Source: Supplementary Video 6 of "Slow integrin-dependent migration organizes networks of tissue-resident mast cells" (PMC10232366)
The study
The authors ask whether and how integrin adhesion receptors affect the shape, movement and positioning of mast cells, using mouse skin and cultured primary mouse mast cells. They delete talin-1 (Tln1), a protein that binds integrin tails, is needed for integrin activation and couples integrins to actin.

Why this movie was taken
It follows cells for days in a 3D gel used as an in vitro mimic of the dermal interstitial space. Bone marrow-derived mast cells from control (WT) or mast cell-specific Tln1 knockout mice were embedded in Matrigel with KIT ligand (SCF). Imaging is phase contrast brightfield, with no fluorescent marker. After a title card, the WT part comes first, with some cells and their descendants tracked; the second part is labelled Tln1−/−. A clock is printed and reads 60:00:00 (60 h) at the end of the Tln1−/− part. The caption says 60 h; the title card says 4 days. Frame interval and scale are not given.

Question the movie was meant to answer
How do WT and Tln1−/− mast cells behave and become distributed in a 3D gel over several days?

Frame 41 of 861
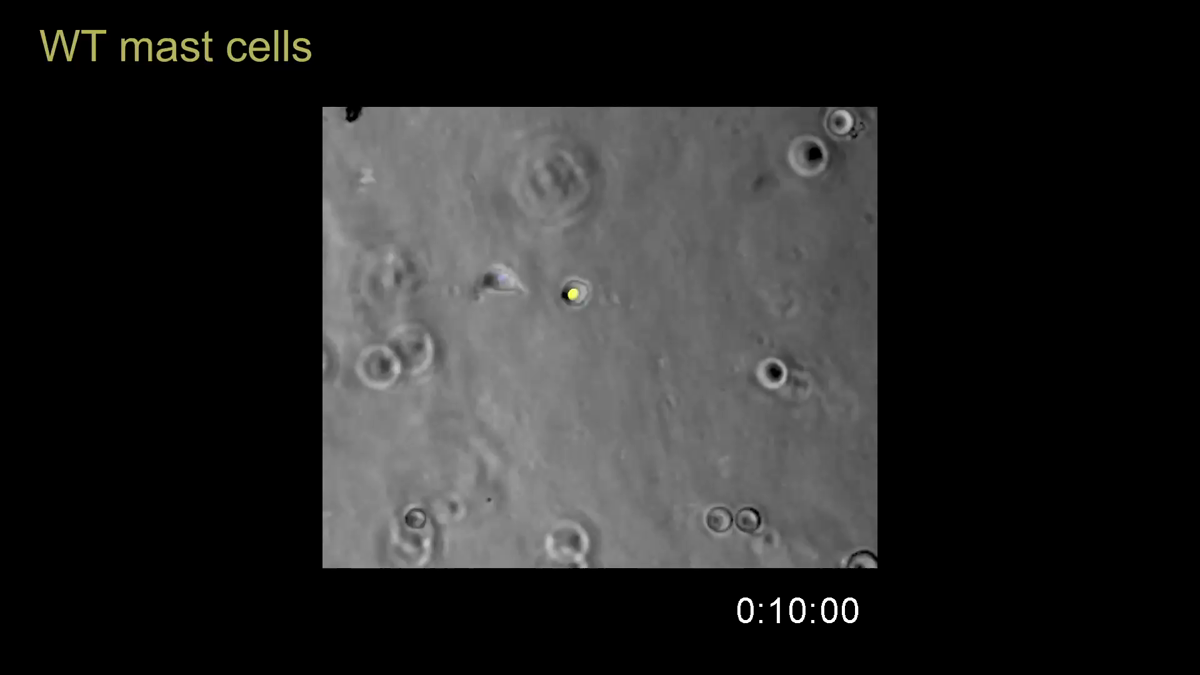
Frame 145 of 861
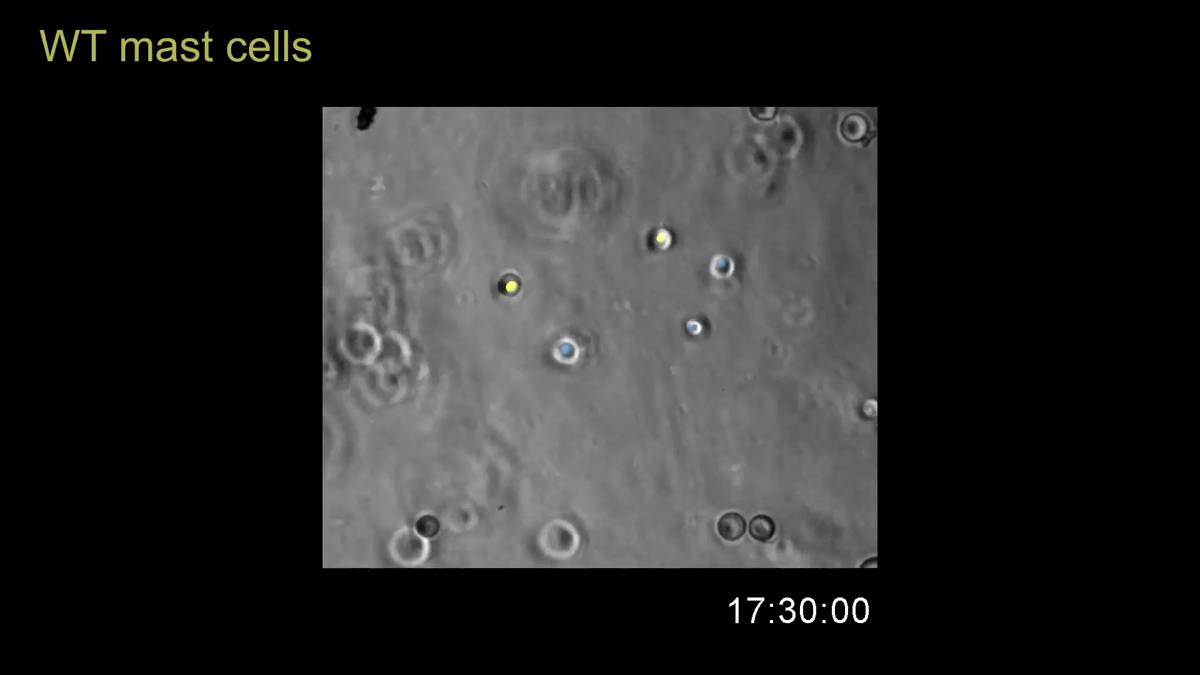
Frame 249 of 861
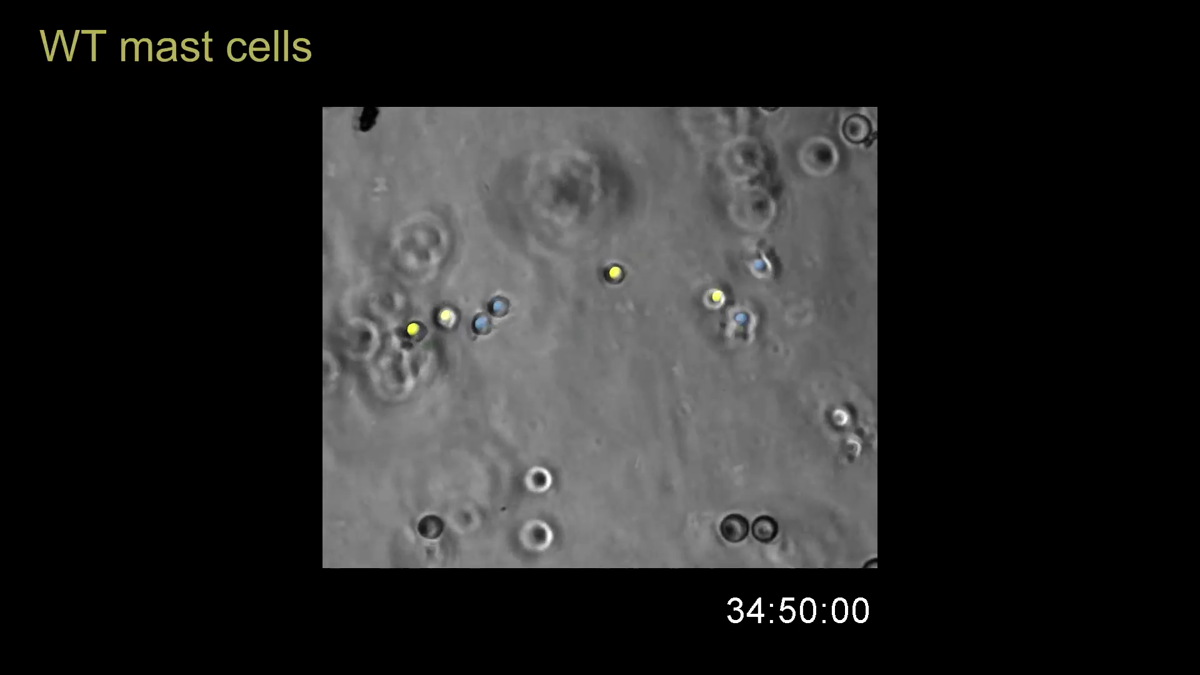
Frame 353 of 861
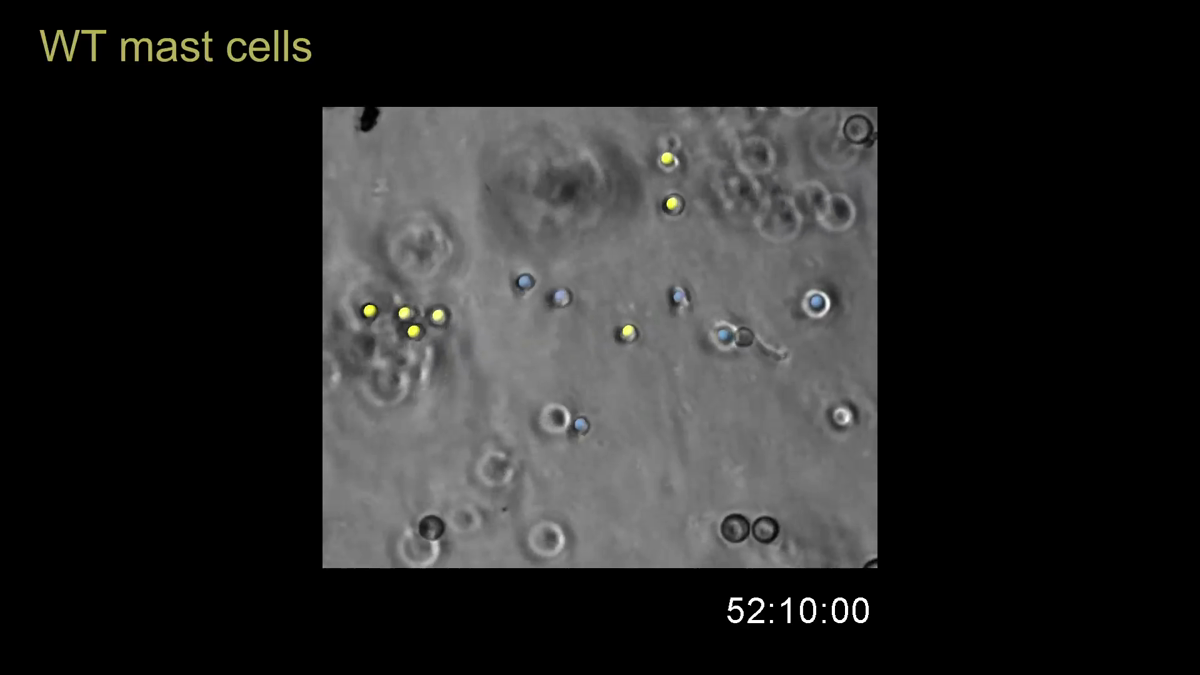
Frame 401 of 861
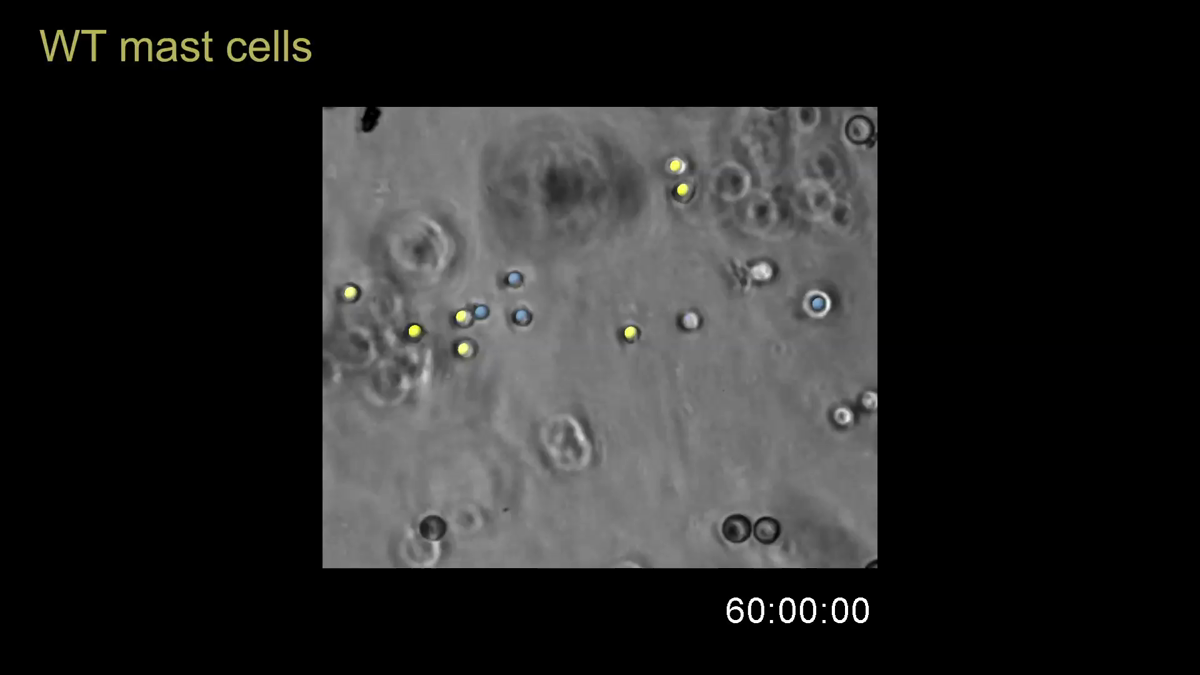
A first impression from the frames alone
WT dispersal stays within almost one focal plane, while WT cells at other depths build groups. Seen: tracked WT cells wander many diameters sideways for 60 h, yet nearly all remain close to focus. Over the same time the blurred groups at the left, top centre and top right enlarge and gain rings without obviously scattering. Inference: free 3D wandering should carry some cells out of focus, so the motile cells may be using an interface, such as the gel bottom or a seam between gel layers, or motile cells may have been selected because they stayed in focus. If so, part of the WT/Tln1−/− contrast could depend on where in the gel the founders sat.

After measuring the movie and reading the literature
Control mast cell clones differ; depth effect unproven
In one control gel, two tracked mast cell families spread sideways near focus while two of five blurred groups stayed compact, but two other blurred groups moved or rearranged and four near-focus cells never moved, so the movie does not show that spreading depends on depth.

The decisive test, height above the slide for each clone with genotypes matched for height, cannot be run on this movie. Depth here is judged only from ring size in one wild-type field, and no other movie repeats it.

Wild-type mast cells were expected to spread through the gel and Tln1-/- cells to stay as clusters. The first reader saw the tracked wild-type cells remain near focus while blurred groups enlarge without scattering, and suspected an interface or selective tracking.

The first half holds. Two founders give 13 labelled descendants, in complete trees, spread over 280 by 110 um. Only 2 of 64 tracked detections with a fitted ring are as wide as the strongly blurred controls. Tracking therefore did not drop daughters that left focus. The choice of founders is untested.

The second half holds for two of five blurred groups. Top centre and the upper-left ring stay in place, though only the first grows. The top-right group rearranges and its footprint grows 2.9-fold, more than any of four Tln1-/- clusters (1.6-2.4-fold). The bottom-centre cells move and come into focus, ring radius falling from 18 to 10 px. The left group is mixed. Conversely, four of four dark-rimmed wild-type cells close to focus never move; they may be dead.

Limited depth range is not by itself strange. In-plane steps are equal in x and y, yet a 50 um band in y holds 11 of 13 endpoints. Two related lineages can end up narrow along one axis by chance. That band was chosen after the fact, and both compact groups are blurred, as a depth effect would predict, so a boundary effect stays open at about 25 %.

Founder depth is an unlikely main cause of the genotype contrast: five of five Tln1-/- single objects and four of four clusters stay put, but few strongly blurred Tln1-/- objects exist for comparison.

The paper says wild-type cells distribute throughout the gel and plots a few large wild-type clusters; I found no depth analysis, and its z-steps served drift correction. Faster movement near the support in Matrigel is already published for glioblastoma cells. What would be new is a mast cell case, which this movie does not establish. My reading is that wild-type groups vary and the figure follows motile ones (about 55 %). The authors' own 10 um z-stacks could settle it.

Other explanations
1. Floor or stiff-boundary effect on the tracked families. FOR: the dark-rimmed cells share a similar focus; gels were liquid for minutes, so cells could settle (inference); published for glioblastoma in Matrigel. AGAINST: 2 of 5 blurred groups move; 4 of 4 dark-rimmed cells do not; no floor identified. About 25 %.
2. Descendants chosen because they stayed in focus. AGAINST: 13 labels, no missing daughter. Under 5 %. Choice of founders is untested.
3. The WT/Tln1-/- contrast comes from founder depth. AGAINST: 5 of 5 Tln1-/- single objects followed stay within about 6 px of drift and 4 of 4 clusters stay in place; speeds used 20 cells per genotype and endpoint clusters three experiments. Not excluded: this Tln1-/- field holds few strongly blurred objects, and depth matching is not described. Under 5 % as main cause.
4. The compact blurred objects are clumps present at the start or non-motile cells. FOR: top centre looks multicellular in the first frame and the ring does not grow. About 15 %.
5. Plane chosen per time point: z-stacks at 10 um steps corrected optical drift. It cannot create a difference within one frame but could hide a slow common drift in depth.

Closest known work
Nearest: PMC3338483 (opened). Glioblastoma cells in Matrigel on glass move about four times faster within about 50 um of the support (29.5 vs 7.6 um/h in 40 % gel) and are rounder above 500 um; it warns that position in the gel alters results. Same: Matrigel and the proposed boundary effect. Different: tumour cells, measured depth, no lineage dispersal or integrin loss. Left as new here: only a possible mast cell case, not demonstrated.
PMC11195982 (opened): breast cancer cells in Matrigel actively move down to adhesive glass, prevented by agarose coating. Different: up to 14 days, tumour cells, heights measured.
PMC10232366 (source, opened): same field, no depth analysis found.
PMC4338181 (abstract opening only): invasion enhanced along a Matrigel interface. Two searches on mast cells or talin in Matrigel gave no other mast cell study.

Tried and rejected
Threshold ring size failed on hand-picked blurred cells. Edge sharpness did not separate tracked cells (8.6-22) from blurred controls (about 6-20), since painted dots hide cell centres. The bright-ring fit separated 6 of 6 strongly blurred controls (17-24 px) from sharp or ring-shaped near-focus ones (6-11 px) and was kept. Its limits: for tracked cells the search began at 7 px, dots can bias it, and dark-rimmed cells are not fitted. Ring size was not converted to depth in um. Descendant selection rejected. In-plane step bias rejected as cause of the narrow y spread, since steps are equal in x and y. Lane reuse was seen but not tested against a random model. Two searches on migration in z gave nothing closer.

